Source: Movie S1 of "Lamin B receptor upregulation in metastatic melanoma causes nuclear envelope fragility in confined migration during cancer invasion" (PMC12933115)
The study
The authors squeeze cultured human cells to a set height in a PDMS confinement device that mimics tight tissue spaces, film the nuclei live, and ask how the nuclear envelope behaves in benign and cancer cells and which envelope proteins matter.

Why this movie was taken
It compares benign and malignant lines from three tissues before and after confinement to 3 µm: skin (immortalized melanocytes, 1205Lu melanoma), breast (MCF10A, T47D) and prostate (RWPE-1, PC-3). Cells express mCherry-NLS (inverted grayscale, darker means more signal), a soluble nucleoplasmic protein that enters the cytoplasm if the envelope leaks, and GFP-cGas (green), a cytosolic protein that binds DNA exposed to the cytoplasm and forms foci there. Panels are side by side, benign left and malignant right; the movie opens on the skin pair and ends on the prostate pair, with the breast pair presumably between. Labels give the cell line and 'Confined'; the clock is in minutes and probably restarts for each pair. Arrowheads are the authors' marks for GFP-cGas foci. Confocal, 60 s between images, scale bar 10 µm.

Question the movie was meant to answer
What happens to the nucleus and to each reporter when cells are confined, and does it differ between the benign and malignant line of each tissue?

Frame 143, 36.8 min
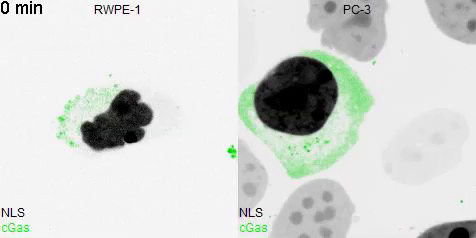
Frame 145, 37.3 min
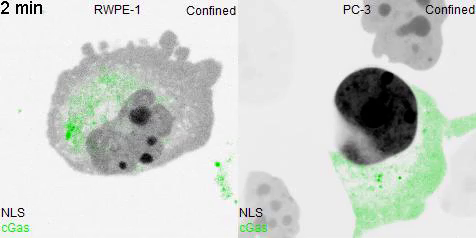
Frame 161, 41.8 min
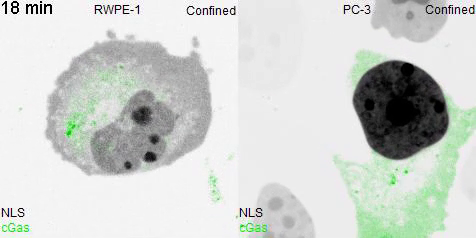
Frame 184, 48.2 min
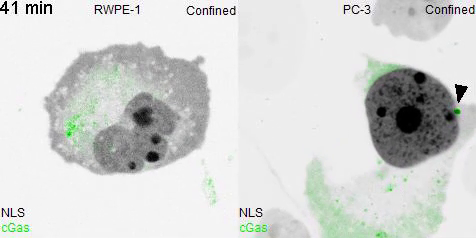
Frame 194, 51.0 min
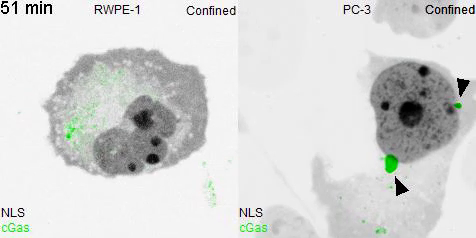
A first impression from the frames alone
The benign nucleus leaks first and most completely, but forms no lasting cGas focus. Seen: between 1 and 2 min mCherry-NLS nearly equalizes between nucleus and cytoplasm, and for about 50 min no compact cGas focus forms at the rim. T47D leaked less and made a strong focus; 1205Lu and PC-3 also made foci. Inference: loss of the soluble barrier and exposure of cGas-accessible DNA may be separable failures. RWPE-1 may tear without pushing chromatin out, or BAF or nucleosomes may shield its DNA. The sparse, speckled cGas pool in this cell is a serious alternative.

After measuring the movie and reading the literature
Squeezed benign nucleus leaks without lasting DNA-sensor spot
One benign prostate cell's nucleus leaks a soluble protein as soon as it is squeezed yet gains no lasting DNA-sensor spot in 49 minutes, a combination the paper already counts in this cell line and treats as a separate kind of damage.

Squeezing this benign RWPE-1 cell to 3 µm made its nucleus lose soluble content within one frame. The nucleus-to-cytoplasm ratio of mCherry-NLS fell from 9.2 to 1.8 between 1 and 2 minutes and stayed near 2 for 49 minutes. The cytoplasm fills up to its peripheral blebs, so the leak is real, although flattening, near-saturated starting nuclei and per-panel contrast blur its size. No lasting green focus forms, while the same measure finds foci in three of three malignant cells. Brief green patches over one lobe at frames 148, 188 and 191 fade by the next frame; I cannot say what they are.

The ranking is weaker. RWPE-1 leads T47D and 1205Lu by only a frame or two, 1205Lu loses more of its nuclear signal, and T47D appears to refill. 'Most completely' cannot be claimed.

What was seen is one cell. The cause is untested: the movie has no DNA or membrane channel and no matched reporter level. The reader's general inference, that losing the soluble barrier and exposing DNA are separable, is nevertheless supported, by the source paper itself. It calls leakage 'permeability' and foci 'rupture'. Across 124 RWPE-1 cells, roughly 45% leak and essentially none form foci. In 1205Lu, LBR depletion, MβCD and simvastatin each cut foci without significantly changing leakage. Melanocytes at 3 µm leak in about 80% yet form foci in about 8% (Fig. S1B,C); Fig. 1D instead gives melanocytes about 20% leakage, so these leakage scores vary between experiments.

The other movies help less than I first thought. In S2, S6 and S7, ten cells leak and eight carry marked foci. The two exceptions are drug-treated 1205Lu cells: simvastatin leaks weakly, and MβCD keeps a small green rim patch, larger than one the authors marked elsewhere. The siLBR and siLaminB2 cells shown in S2 barely leak. Beyond this paper, confined zebrafish neural crest cells leak NLS reporter without cGAS or BAF foci.

The main rival is reporter supply. Green here is granular, with no measurable diffuse pool at the cell periphery. 1205Lu also looks nearly empty beforehand yet forms bright foci, but contrast is set per panel and I found no expression matching in the passages read. Shielded DNA is possible but unsupported.

I favour permeabilization without chromatin escape, about 65% for this cell. The finding is already plotted in the source paper; only the speed and persistence of one leak, in a cell with an unusually lobed nucleus, are additional.

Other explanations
1) Too little usable GFP-cGas in this cell (about 25-30%). For: green is granular, 0.00 in the peripheral cytoplasm box. Against: 1205Lu and T47D show little diffuse green beforehand yet form bright foci; contrast is per panel, so this weakens but does not remove it. The paper's near-zero RWPE-1 rate is only as good as RWPE-1 expression, for which I found no matching in the methods passages read.
2) DNA exposed but shielded by BAF, nucleosomes or chromatin state (about 5%). For: micronuclear rupture is not sufficient for cGAS (PMC9894866). Against: no extruded bleb seen; in LBR-depleted 1205Lu organoids the authors never saw DNA blebs without a cGas focus. Untested in RWPE-1.
3) Focus outside the optical plane (a few percent). For: transient green over a lobe at frames 148, 188, 191. Against: cell held at 3 µm; the green never persists.
4) Leak is an optical effect of flattening (under 3%). Against: cytoplasm fills up to the peripheral blebs and stays filled. Flattening does affect magnitudes.
5) Atypical or unhealthy cell: nucleus lobed before confinement. A possible contributor; the RWPE-1 cell in Fig. 1B stays intact.

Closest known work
Nearest: PMC12933115 (source, opened): same line, device and reporters; quantifies RWPE-1 leakage and its near-absence of foci. Left as new: only the speed and duration of the leak in one cell.
PMC13661264 (opened, passages): confined zebrafish neural crest cells leak NLS-emGFP without BAF or cGAS foci; authors suggest pore stretching. Same: leak without cGAS focus, with laser-rupture positive control. Differs: about 5% leak, in vivo.
PMC9894866 (opened, abstract passage): micronuclear rupture is permissive but not sufficient for cGAS. Differs: micronuclei.
PMC12669966 (opened, abstract and start of results): cGAS marks ruptured blebs less reliably than lamin B1 loss. Differs: blebs, fixed follow-up.
PMC9617480, PMC12583611, PMC13352952: search abstracts only, not opened.

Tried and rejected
Spliced or repeated frames: consecutive confined RWPE-1 frames differ by about 4-8 grey levels, none duplicated. Ranking completeness across lines: rejected because of saturation, flattening and per-panel scaling. Automatic masks failed for PC-3 frame 145 (folded nucleus) and 1205Lu from frame 26 (nucleoli only); fixed boxes used instead. My first RWPE-1 boxes were misplaced for the nucleus in frames 143-144. Brief green over one lobe as a real focus: rejected because it drops back within a frame, though its cause is unsettled. siLBR and siLaminB2 cells in S2 as repeats: rejected, since their measured cytoplasm does not rise. The MβCD cell in S6 as a clean repeat: downgraded, because its persistent 27-41 px green rim patch is larger than the 16 px patch at the siLap2b focus the authors marked. Searches found nothing closer.

